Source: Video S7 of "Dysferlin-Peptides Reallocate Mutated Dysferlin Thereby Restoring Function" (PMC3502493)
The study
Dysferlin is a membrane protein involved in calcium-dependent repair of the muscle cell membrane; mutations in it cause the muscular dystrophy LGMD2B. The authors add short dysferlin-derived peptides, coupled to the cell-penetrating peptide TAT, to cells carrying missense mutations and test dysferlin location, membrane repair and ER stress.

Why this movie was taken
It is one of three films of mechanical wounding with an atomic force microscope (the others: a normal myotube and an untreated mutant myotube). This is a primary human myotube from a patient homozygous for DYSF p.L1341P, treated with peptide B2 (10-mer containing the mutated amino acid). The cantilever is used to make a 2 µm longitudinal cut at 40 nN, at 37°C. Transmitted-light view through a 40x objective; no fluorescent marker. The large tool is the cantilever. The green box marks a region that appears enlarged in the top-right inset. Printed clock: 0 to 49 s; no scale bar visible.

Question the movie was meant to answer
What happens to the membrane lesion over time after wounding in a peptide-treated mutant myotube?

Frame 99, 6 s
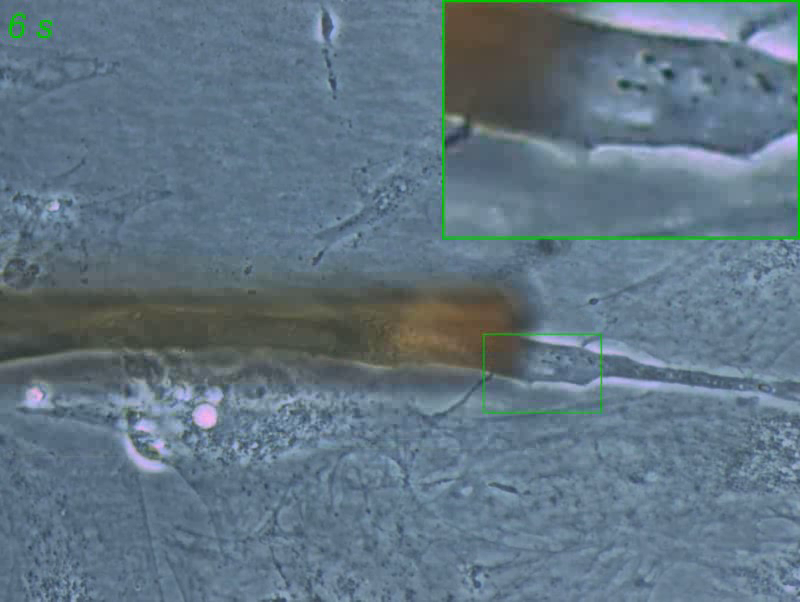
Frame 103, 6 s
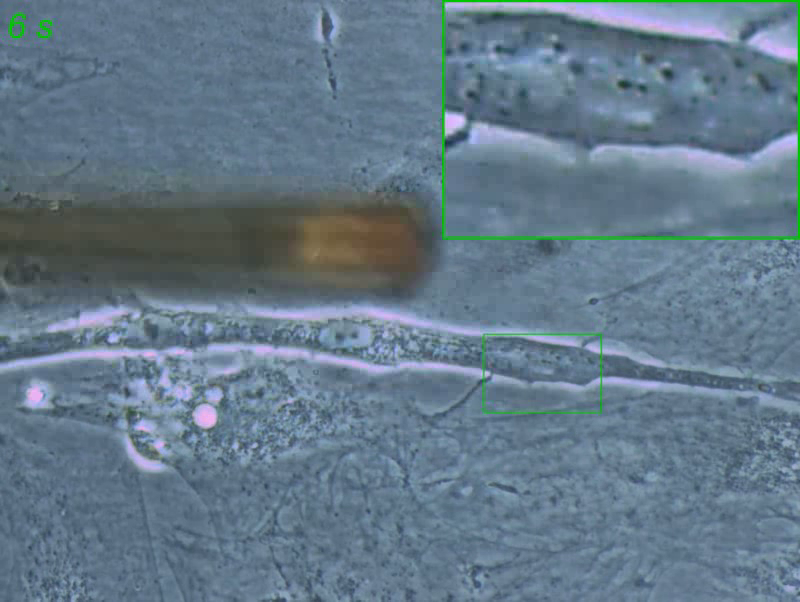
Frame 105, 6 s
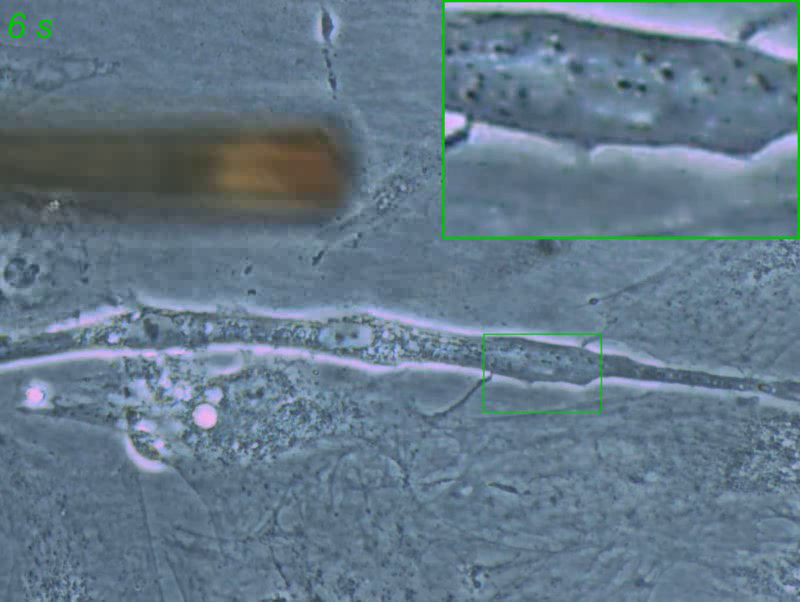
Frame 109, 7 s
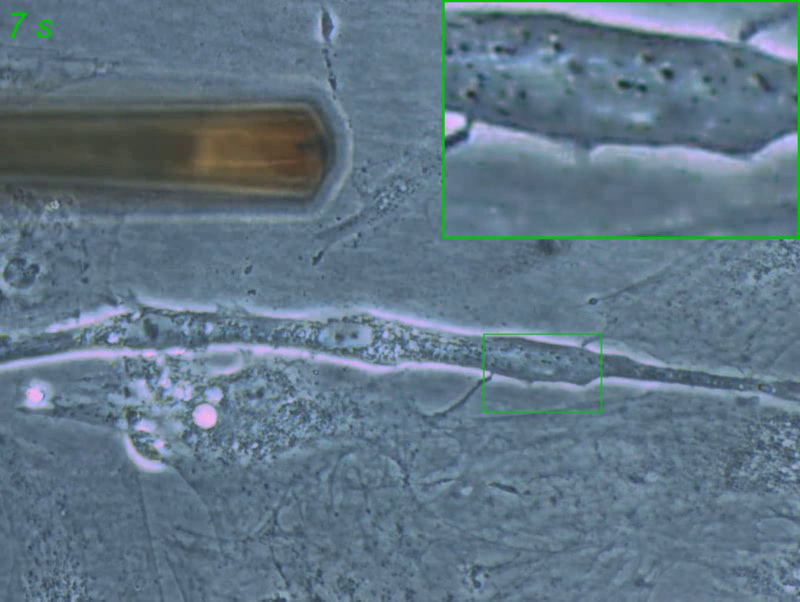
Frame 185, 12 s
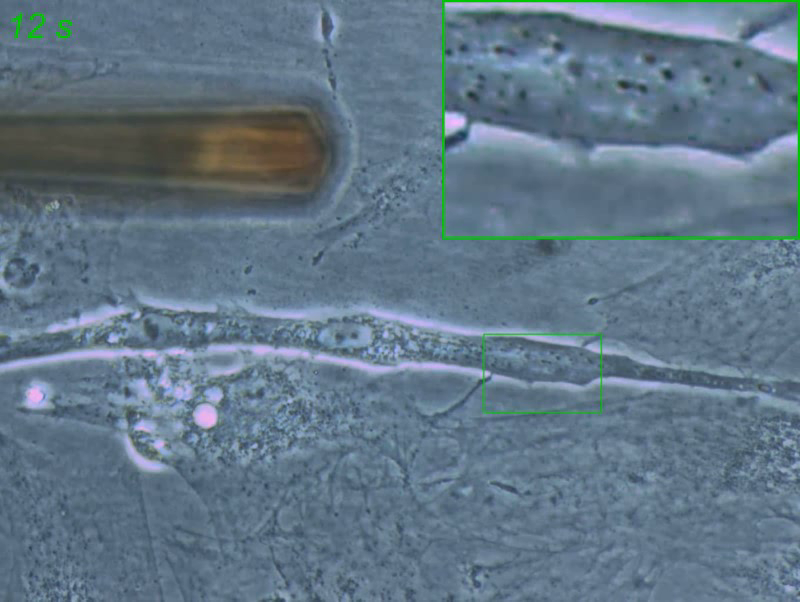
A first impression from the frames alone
The lesion fades with a short lag and a long tail, unlike a single-rate or all-at-once closure. Frames and earlier note measurements: the patch changes little until about 8 s. Its contrast is half the early value at about 14 s, a third at 18 s, a quarter at 24 s, a fifth at 30 s, an eighth at 42 s and a tenth at the end. A single exponential with that half-time would leave much less by 36 to 49 s, and there is no sudden snap. Established: vesicle patching is often pictured as a rapid event followed by slow cortical rebuilding, while cells recovering from a brief mechanical load relax with long, power-law-like tails. Inference: the visible fading may combine an active step after the lag with passive viscoelastic filling of a dent. Optical closure time should then not be read as bilayer sealing time. The early lag fits a purely passive recovery poorly, so the mixture is the interesting possibility.

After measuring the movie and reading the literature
Wound mark fades smoothly; two-step repair unproven
In one film of one treated muscle cell, the pale mark left by a tiny cut loses half its contrast in about 7 seconds and most of it by 40 seconds, but the film cannot establish a starting delay, two separate stages or a true long tail.

This concerns one lesion in one cell. Nothing in the assay separates passive relaxation from repair: there is no sub-piercing indentation, dye, actin label or calcium control. The cause is therefore untested.

When the cantilever lifts, it leaves a pale, elongated mark, about 1.7 by 0.8 um by my conversion, that was absent before contact and appears in both inset and main view. The first reader's fading numbers are good: half at about 14-15 s on the clock, a third near 18-19 s, a quarter near 24 s, a fifth at 24-30 s, an eighth near 36-41 s, about a tenth at the end. Uninjured areas stay nearly constant, so drift or focus does not produce the fading. There is no sudden snap.

The claimed lag is equivocal. In both views the steepest proportional fall is in the first second, and two inset estimators fit almost no lag. Yet a tighter inset template and the main view give 1.7 and 2.1 s, slightly more than ordinary cytoplasmic fluctuations produce (4 of 155 simulations reach the former). The pattern is a drop, a brief shoulder and then a fall. The leaving tool's shadow and stepwise video compression affect exactly these frames.

The tail is neither established nor excluded. If contrast must return exactly to its old level, one exponential misses. Allowing a constant offset of about 7-11%, an exponential of about 8 s does as well as two exponentials and better than a power law. Adding uninjured-place traces to a single exponential yields as large a fit gain in 15% and as large an offset in 8% of simulations. The main view agrees. But the test is not powerful: an implanted 20% slow tail is caught only about half to two thirds of the time. The mark outshines every uninjured position until about 30 s, though those positions overlap, and is no longer distinct later.

The comparison movies do not settle it. Marks in the normal cell are tiny and fade in seconds among moving granules, one partly returning. The untreated mutant's mark grows, which argues against passive relaxation alone, but it is another cell and site.

The paper already shows this lesion's disappearance in Fig. 4G-I, without a curve; about 16-22% of contrast remains at its 30 s panel. Calcium imaging elsewhere gives hole closure of about 5-7 s, and two-phase responses to AFM indentation are known. The caution that optical fading is not bilayer sealing follows from the method. What is new is only a single-lesion contrast curve, so I score it low.

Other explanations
1) Active step after a lag, then passive filling (first reader). For: shoulder and 1.7-2.1 s lag in two estimators; structured residuals of a pure exponential. Against: steepest fall is in the first second; lag 0-0.65 s in the other two estimators; double exponential no better than offset. Likelihood 0.15; mechanism wholly untested.
2) Small permanent scar or moved texture makes the tail. For: offset fit equals double exponential; late values overlap uninjured places. Against: slow decline continues after 30 s. 0.5 as cause of the tail.
3) Genuine slow viscoelastic phase. For: residual at 24-32 s; limited power of the null test. Against: power law worse than offset. 0.3 as cause of the tail.
4) Focus drift or display scaling. Against: controls stable within about 2.5 levels while the patch loses about 40. 0.03 for the main fading.
5) Compression and tool shadow shape the first 2 s and the plateaus. For: stepwise traces and disagreeing estimators. 0.6 as contributor.

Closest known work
Nearest opened: PMC3502493, same cell; reports disappearance without kinetics, so only a single-lesion contrast curve is left as new. PMC7895973 (opened): calcium imaging in laser-wounded MCF7 cells, hole closure 5.45 +/- 2.25 s and 6.81 +/- 4.69 s; similar order, different cell, injury and readout. PMC13008352 (opened): AFM indentation gives a fast then slower phase lasting up to about 5 s, treated as roughly exponential and poroelastic; two-phase mechanics is known, but bead height under load, not fading of a cut. PMC8509258 (opened): review of membrane resealing and cortical actin restructuring. PMC3776555 and PMC3274833 (seen in checks, not opened): muscle lesion removal, and repair in dysferlin-deficient human myotubes.

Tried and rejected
First main-view measurement was at the wrong place (box corner) and was discarded; correct peak (372, 548) used in checks. First null test crashed, redone in a check. My earlier statement that the lag was simply not confirmed was too strong; a check made it equivocal. Not preferred: double exponential, power law. Rejected: drift or focus as main cause; steady edge-in narrowing. S5 spots not fitted because granules dominate. Searches on deformation recovery returned mostly irrelevant papers, so absence of a precedent is weak evidence. One unrelated paper opened by mistake.

